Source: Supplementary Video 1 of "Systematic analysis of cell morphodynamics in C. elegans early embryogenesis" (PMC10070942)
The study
The authors film 52 C. elegans embryos in 3D for 2 hours from the two-cell stage, with nuclei labelled with GFP and cell membranes with mCherry. Software detects and names the nuclei, restores the membrane images, and segments each cell using its nucleus as a marker, so that shape, volume and contacts can be measured. All embryos hatched.

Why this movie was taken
It shows the segmentation output for one embryo, limited to cells that completed their cell cycle during recording. It is a gallery on black: 49 separate cells in five rows, each in a fixed place above its lineage name (ABa, ABp, EMS, P2, etc.). Cells are grey-scale 3D renderings; what the grey shading reports is not stated. Cells of different generations appear together in the first frame, so each is probably played from its own start, not in embryo time; this is not stated. Images were recorded every 30 s with 0.5 µm optical sections; playback timing is not stated. There is no clock or scale bar.

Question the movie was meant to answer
What do the individually segmented cells look like, and how do their shape, size and time on screen compare?

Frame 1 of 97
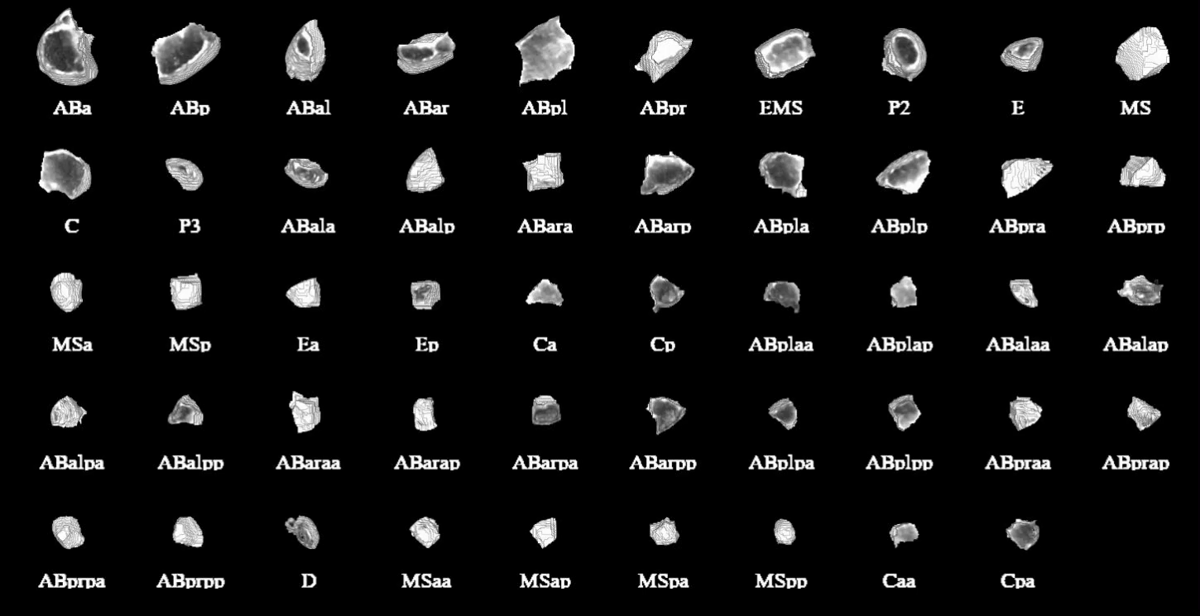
The C. elegans embryo is cleaving: a fixed volume of cytoplasm inside a rigid eggshell is being split into ever smaller cells, with essentially no growth between divisions. In the intact embryo, membrane-bound cells are shaped by cortical actomyosin tension, adhesion to neighbours and eggshell confinement, while polarity proteins offset the spindle in the P lineage so that sisters differ in size, fate and cell-cycle length. The study separates these cells computationally to ask how each one's shape and volume change over its lifetime; here that lifetime probably appears as time on screen.

All 49 cells are present, from ABa, ABp, EMS and P2 to great-great-granddaughters of AB, so this is probably each cell soon after birth rather than one embryonic moment. The size hierarchy shows reductive cleavage, with ABa and ABp dwarfing descendants such as ABalpa. P2's daughters look markedly unequal, C large and P3 small, as expected of an asymmetric germline division. Many cells have flat faces and corners, such as the blocky MSp and the wedge-shaped Ea, consistent with packing against neighbours now removed from view. P4, the germline precursor, is absent, consistent with its known slow cycle outlasting the recording.

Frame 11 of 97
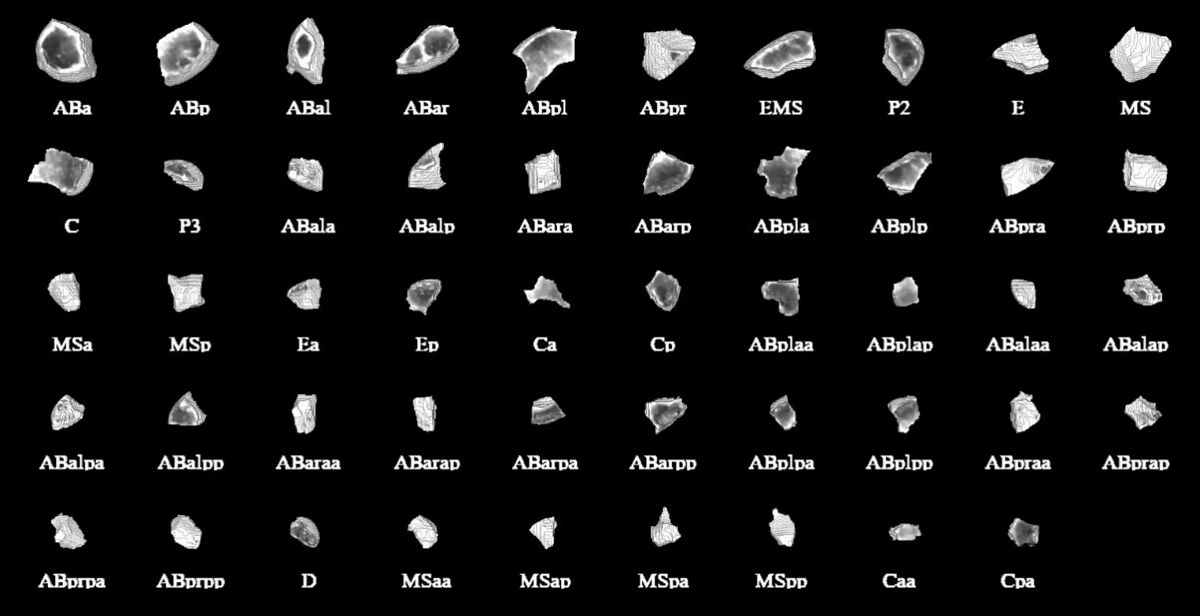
The blastomeres are remodelling within their cycles, changing shape while their silhouettes stay of similar size, as expected when cortical tension and adhesion rearrange contacts around a nearly fixed cell content. ABpl draws one corner out into a slender, knob-tipped process that lengthens, then broadens at its base and persists. In other work, ABpl and MS are the most irregular early cells, and ABpl's shape changes are proposed to help pattern left-right asymmetry (PMC7721714), so this may be that behaviour, although the movie shows neither neighbours nor actin.

C stretches and becomes bent, and Ca briefly arches; such concave faces suggest moulding around rounder, tenser neighbours. EMS lengthens into a shallow arc. P2 changes from a smooth oval to a half-moon with one flatter side, and E also becomes more angular, probably as contacts widen after birth. ABa instead loses its early peak and looks rounder. MSpa's slender spike lasts several frames, so it could be a protrusion or misassigned membrane; ABprpp's brief one is less convincing. All 49 cells remain, so no lifetimes have yet ended.

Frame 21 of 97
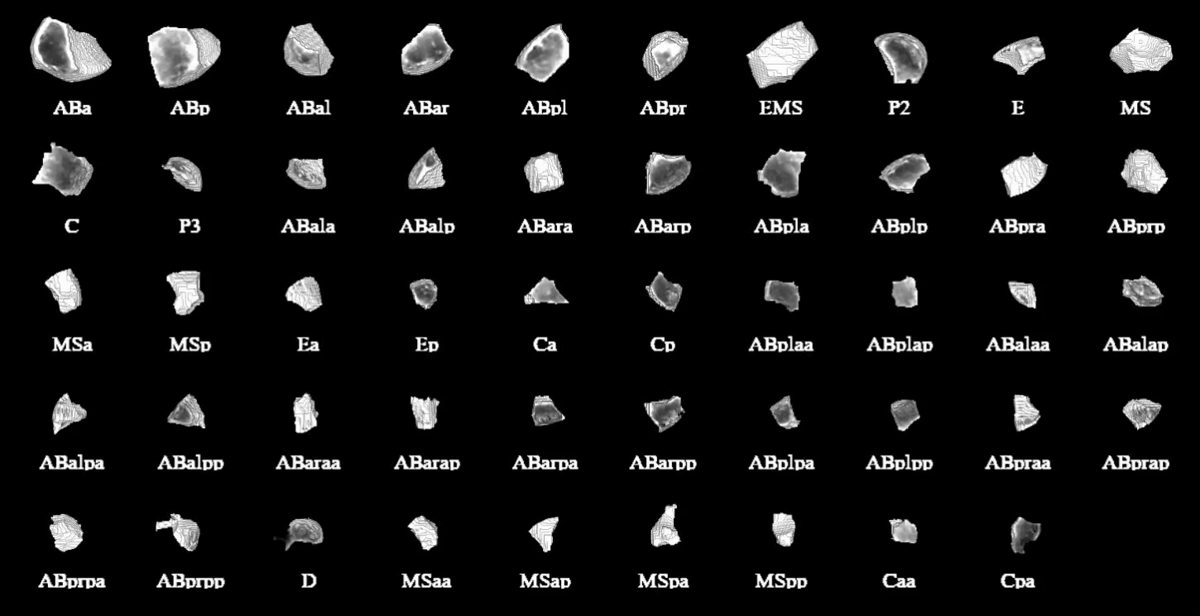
ABa and ABp appear to be entering division together. Both keep compact outlines until late in the interval, then lengthen abruptly within a couple of frames. This fits anaphase, when the spindle elongates and the cell stretches before its furrow closes, and the near-synchrony expected of AB sisters. No spindle or completed furrow is visible, and a mask that already includes both nascent daughters would look similar.

EMS changes over nearly the same frames, from a long, bent cell to a broad block. If the three cells are aligned in time, EMS may be rounding for its own mitosis or yielding to the stretching AB cells. P2 draws out a narrow tip that then disappears.

ABpl's extension was temporary: it shortens into a compact oval, while ABal and ABpr also become rounder. Rising cortical tension before mitosis could explain this. ABpla's arm shortens more slowly. All 49 cells remain, so no lifetime has ended.

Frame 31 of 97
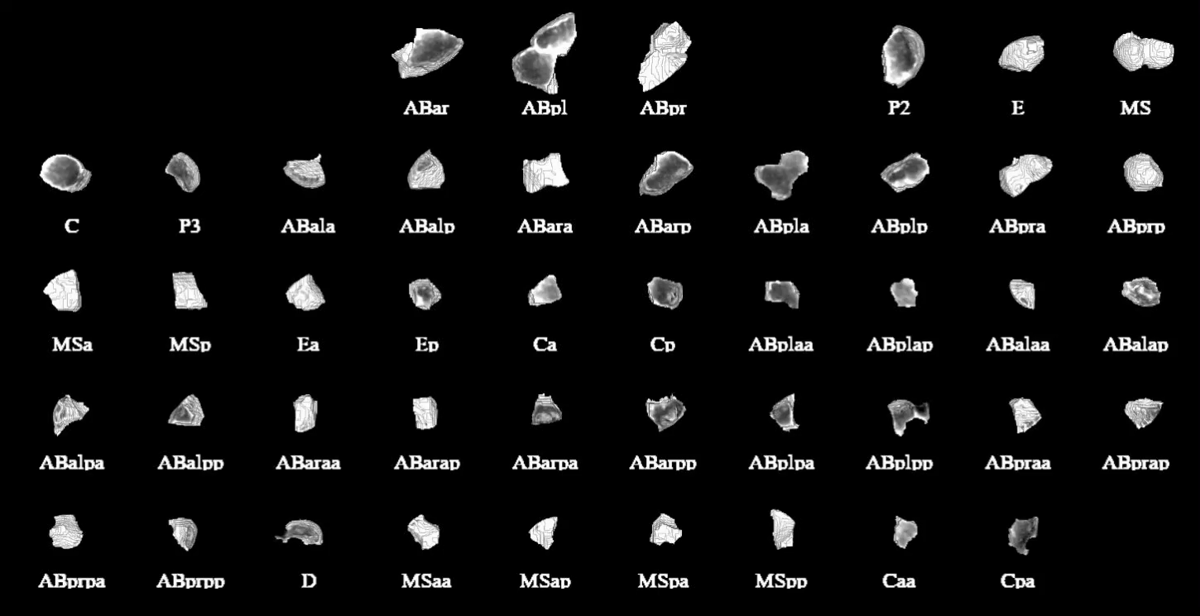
The first cell lifetimes end in division. ABa and ABp deepen into two-lobed shapes and vanish one frame apart, strengthening the anaphase reading; EMS narrows into a large and a smaller lobe, then disappears with ABal a few frames later. EMS was therefore probably preparing for its own mitosis rather than merely yielding to the AB cells. A contractile actomyosin ring would normally drive such pinching, and each mother's label evidently persists until its daughters are nearly separate.

ABar, ABpl and ABpr lengthen or constrict at the waist about five frames after ABa and ABp did, and by the end, some five frames later again, ABara, ABpla and ABpra are stretching too. If playback starts at each cell's birth, AB cycles are still similar in length but already lengthen a little with each generation.

MS becomes a pair of round lobes while its sister E stays compact, consistent with the known slower E cycle. C loses its corners and becomes nearly spherical, probably by pre-mitotic cortical stiffening. P2 remains undivided, its brief tip again retracting, and P3 keeps its half-moon shape.

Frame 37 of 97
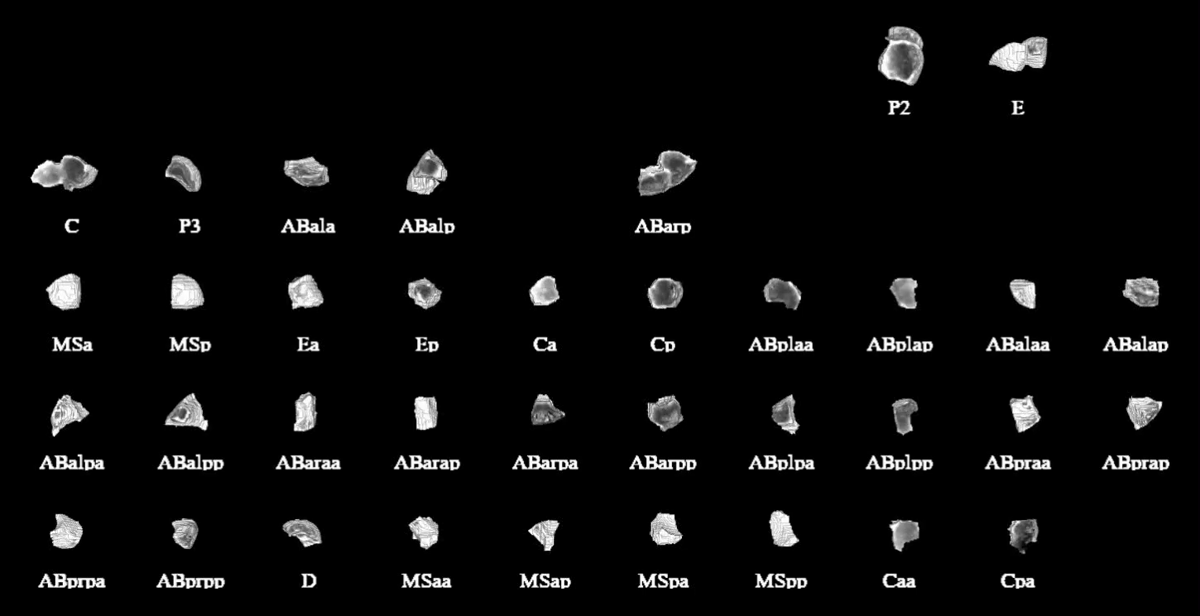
Division now reaches the slower lineages, and P2 shows the asymmetry of the germline. After its AB counterparts and EMS have gone, P2 cleaves into a large round lobe and a smaller cap, presumably C and P3. In other work, PAR polarity offsets this spindle and delays P-lineage mitosis. E constricts just after MS disappears, strengthening the evidence for its slower cycle, and C pinches soon afterward, supporting the earlier pre-mitotic rounding reading.

The AB granddaughters' daughters finish within a few frames of one another: ABara, ABpra and ABpla go, then ABplp and ABprp. ABarp remains two-lobed, and ABalp, the latest of these to cleave visibly, is now split by a sharp boundary into two halves. ABala shows no furrow, although it could be cleaving along the line of sight, so their synchrony is loose. ABplp's lobes are round when its furrow appears, then become angular and abut broadly, probably as mitotic tension relaxes and the sisters adhere.

No later-generation AB cell, such as ABplaa, has finished. If playback starts at birth, this fits cycles lengthening as cleavage proceeds.

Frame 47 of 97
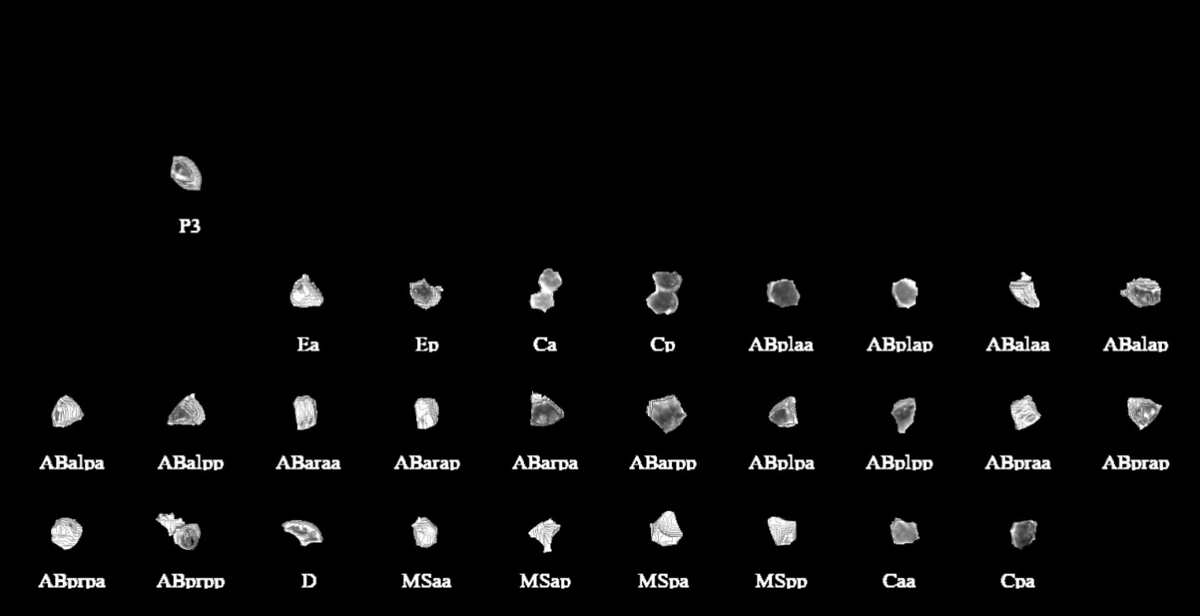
Lineage-specific clocks now separate sister branches further. ABala, ABalp and ABarp go first, followed closely by P2, E and C. MSa then splits into two lobes, MSp follows slightly later, and both are gone by the end. If each frame is one 30 s time point, MSa and MSp last about 23 minutes, within the 22-24 minutes reported for them (PMC4152275). Their E-derived counterparts, Ea and Ep, stay undivided. In other work, these gut precursors acquire a G2 gap phase (PMC9641140) and move inward before dividing; their delay here fits that, but isolated cells cannot show ingression.

Ca and Cp lengthen together and pinch into similarly sized lobes joined by narrowing waists, indicating synchronous, roughly equal cytokinesis. P3, by contrast, only fills out its concave side, from half-moon to lens, probably as cortical tension rises before mitosis or neighbours yield. ABplaa, ABplap and ABprpa also become rounder, but no AB cell of their generation shows a furrow, strengthening the case for lengthening AB cycles.

A ragged extension switches on and off on ABprpp, and in one frame when ABprpp lacks it, its sister ABprpa carries a similar one. This is almost certainly one patch of misassigned membrane passed between neighbouring masks, not a protrusion.

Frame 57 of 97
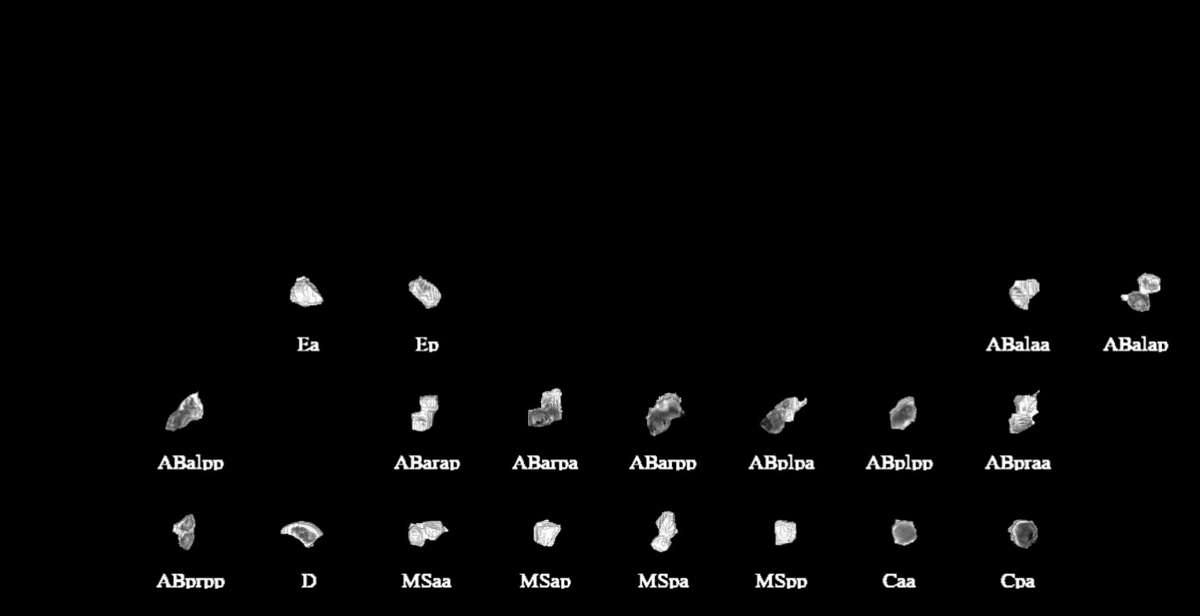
The fourth round of AB divisions seen here begins, and P3 makes the next asymmetric germline cut. P3 pinches into a larger and a smaller lobe, presumably D and P4, then disappears, so its earlier filling-out was probably pre-mitotic. D, already shown from its own start, keeps its crescent shape.

ABalpa, ABprpa and ABplaa stretch and finish first; ABplap, ABprap and ABaraa follow, while ABplpp remains undivided. This supports longer, less synchronous AB cycles. ABarap rounds up from a block and then splits, and ABalap also rounds before pinching, the sequence expected when cortical tension clears space for a spindle. MSaa and then MSpa become two-lobed alongside them, whereas MSap draws in its arms and becomes compact. Caa and Cpa look rounder, but Ea and Ep show no furrow, consistent with their known gap phase.

ABprpp's ragged extension keeps blinking and is gone before the compact body constricts; a similar one caps the dividing ABprpa in its last frame, again marking misassigned membrane rather than a protrusion of either sister.

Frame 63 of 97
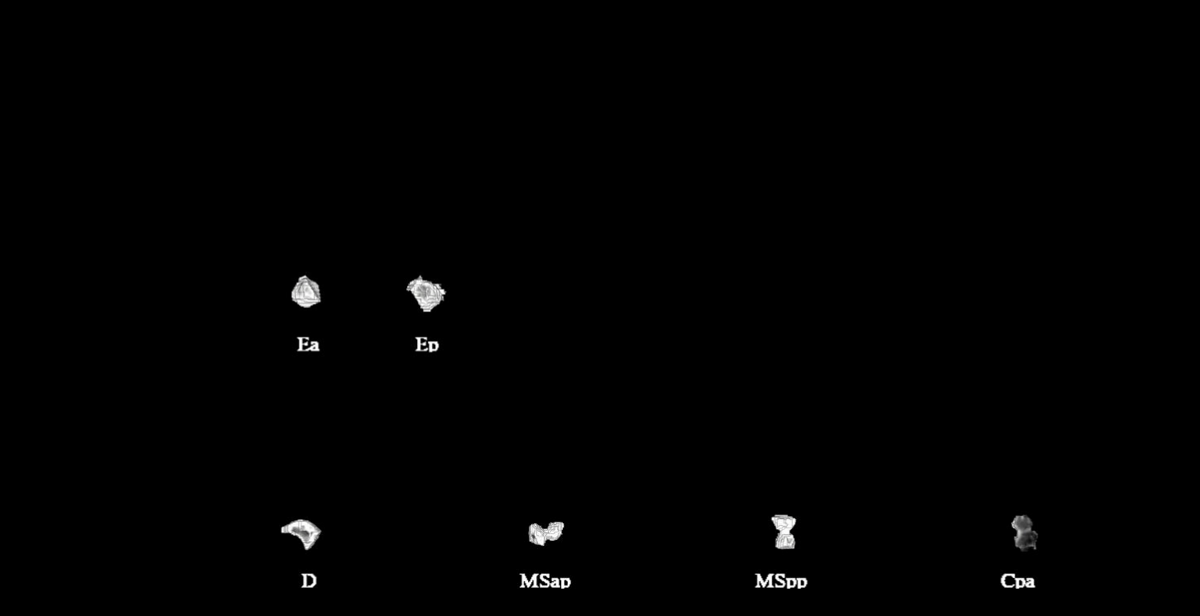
The last AB cells of this generation finish dividing, leaving the slower MS, C, D and E branches. ABplpp pinches at the start of the interval, stays two-lobed for several frames and is the final AB cell to go; its predecessors leave a few at a time, showing the spread within this round.

The MS sisters have also drifted apart. MSaa and MSpa are gone before MSap and MSpp begin to furrow, and those two then split almost together: MSpp lengthens from a block into an hourglass, while the compact MSap flattens on one side before folding into two lobes. In other work, the earlier pair forms mostly pharynx and the later pair mostly body-wall muscle, and Wnt/POP-1 differs between most anterior and posterior sisters (PMC4619327), so the same polarity may influence timing as well as fate. Size is a rival explanation: the earlier sister of each pair has a silhouette roughly 15% larger, and in other work MS cycles lengthen as cells get smaller (PMC4309120).

Caa divides slightly ahead of Cpa, now two-lobed. D becomes more sharply bent. Ea and Ep remain unfurrowed, as expected of their gap phase; Ep's changing ragged edge could be segmentation noise.

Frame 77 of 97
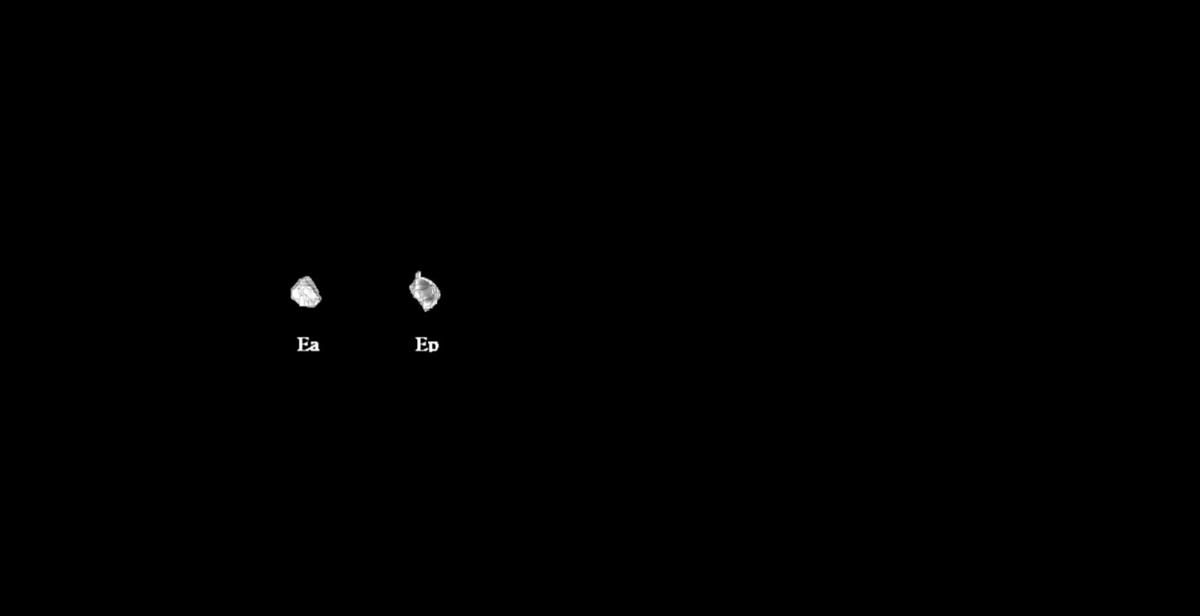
D, the muscle-founder sister of the germline precursor P4, now completes its slow cycle, leaving only the gut precursors Ea and Ep undivided. After MSpp and Cpa, then MSap, finish, D stays a bent crescent for a few frames. It then quickly fills its concave side, splits into two broadly touching lobes of roughly similar size, narrows at the waist and is gone. P3 also filled out before cleaving, so this is probably the same pre-mitotic rise in cortical tension followed by ring constriction, but here without the marked asymmetry of a germline division.

Ea and Ep show no furrow, strengthening the case for their gap phase. In other work, they constrict their myosin-rich outer surfaces and ingress during this long cycle (PMC10081768), yet shortening the cycle by removing the WEE-1.1 kinase did not disrupt gastrulation (PMC4152275), so the full delay is not required for ingression. Ep's ragged edge vanishes abruptly, supporting segmentation noise, but a narrow projection persists on its now compact body. This could be a last thin contact between neighbours or misassigned membrane; without neighbours or the embryo surface, ingression cannot be judged.

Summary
The early C. elegans embryo divides a nearly fixed volume into smaller cells, and each lineage runs its own cycle clock. All 49 cells are present at frame 1, probably each near birth. Through frame 21 they remodel against neighbours removed from view: ABpl extends and retracts, and ABa and ABp lengthen for division. ABa, ABp and EMS are gone by frame 31 and their AB daughters and MS by frame 33. The next AB generation, with P2, E and C, finishes by frame 39, P2 unequally, then MSa and MSp (46), Ca and Cp (48). The last AB generation leaves over frames 52-62 and P3 at 55, then Caa, Cpa, MSpp, MSap (62-65) and D (76). Ea furrows at about frame 92 and is gone by 96; Ep splits about two frames later and is still two-lobed at the end. If each frame is one 30 s time point, lifetimes run from about 13 to at least 48 minutes. MSa and MSp at 23 minutes match the reported 22-24, and Ea at about 47 is somewhat above the reported 40-42 (PMC4152275). That supports the mapping, which remains an inference.

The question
The movie answers this largely. Frame 1 shows size best: ABa and ABp dwarf their descendants, and C greatly exceeds P3. Shape follows the cycle: cells are angular, bent or crescent-shaped while packed (frames 1-21), many become compact or rounder before mitosis (Ca, Cp at 37; Caa, Cpa at 57), then two-lobed at cytokinesis (P2, C, ABarp at 37; MSaa at 57). Time on screen ranks ABa and ABp shortest (26-27 frames), then their daughters and EMS (30-32), the next AB generation (33-38) and the last (52-62), with P3 (55) and D (76) outlasting AB cells born at similar times and Ea and Ep longest (95 or more). Without a scale bar or stated timing, volumes and durations are only relative, and contacts cannot be judged. Some spikes are segmentation errors: one ragged patch alternates between the sisters ABprpa and ABprpp (frames 44-53).

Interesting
First, MSaa and MSpa divide 6-8 frames before their sisters MSap and MSpp. Wnt/POP-1 asymmetry may set timing as well as fate, but the earlier cells also look roughly 15% larger in silhouette, and MS cycles lengthen as cells shrink (PMC4309120). I am confident of the order in this embryo, unsure of the cause. Compare MS cycle length with measured volume across all 52 embryos, then after reducing POP-1 in MS descendants.

Second, P3 and D fill their concave sides shortly before cleaving, and MSap draws in its arms, whereas ABara and MSpp keep blocky outlines until they lengthen to divide. Mitotic cortical tension may overcome neighbour pressure to different degrees. I am moderately sure of the shapes, unsure of the mechanics. Measure sphericity against nuclear-envelope breakdown and contact area, then repeat with myosin II acutely inactivated.

Third, ABpl draws out a long extension early and withdraws it before mitosis, while ABpr shows none comparable. Another atlas also ranks ABpl among the most irregular early cells (PMC7721714), so this could be the shape change linked to left-right patterning. I am moderately sure, since it persists for many frames, but mis-segmentation is possible. Image cortical actin and raw membrane together in ABpl, and block Arp2/3.

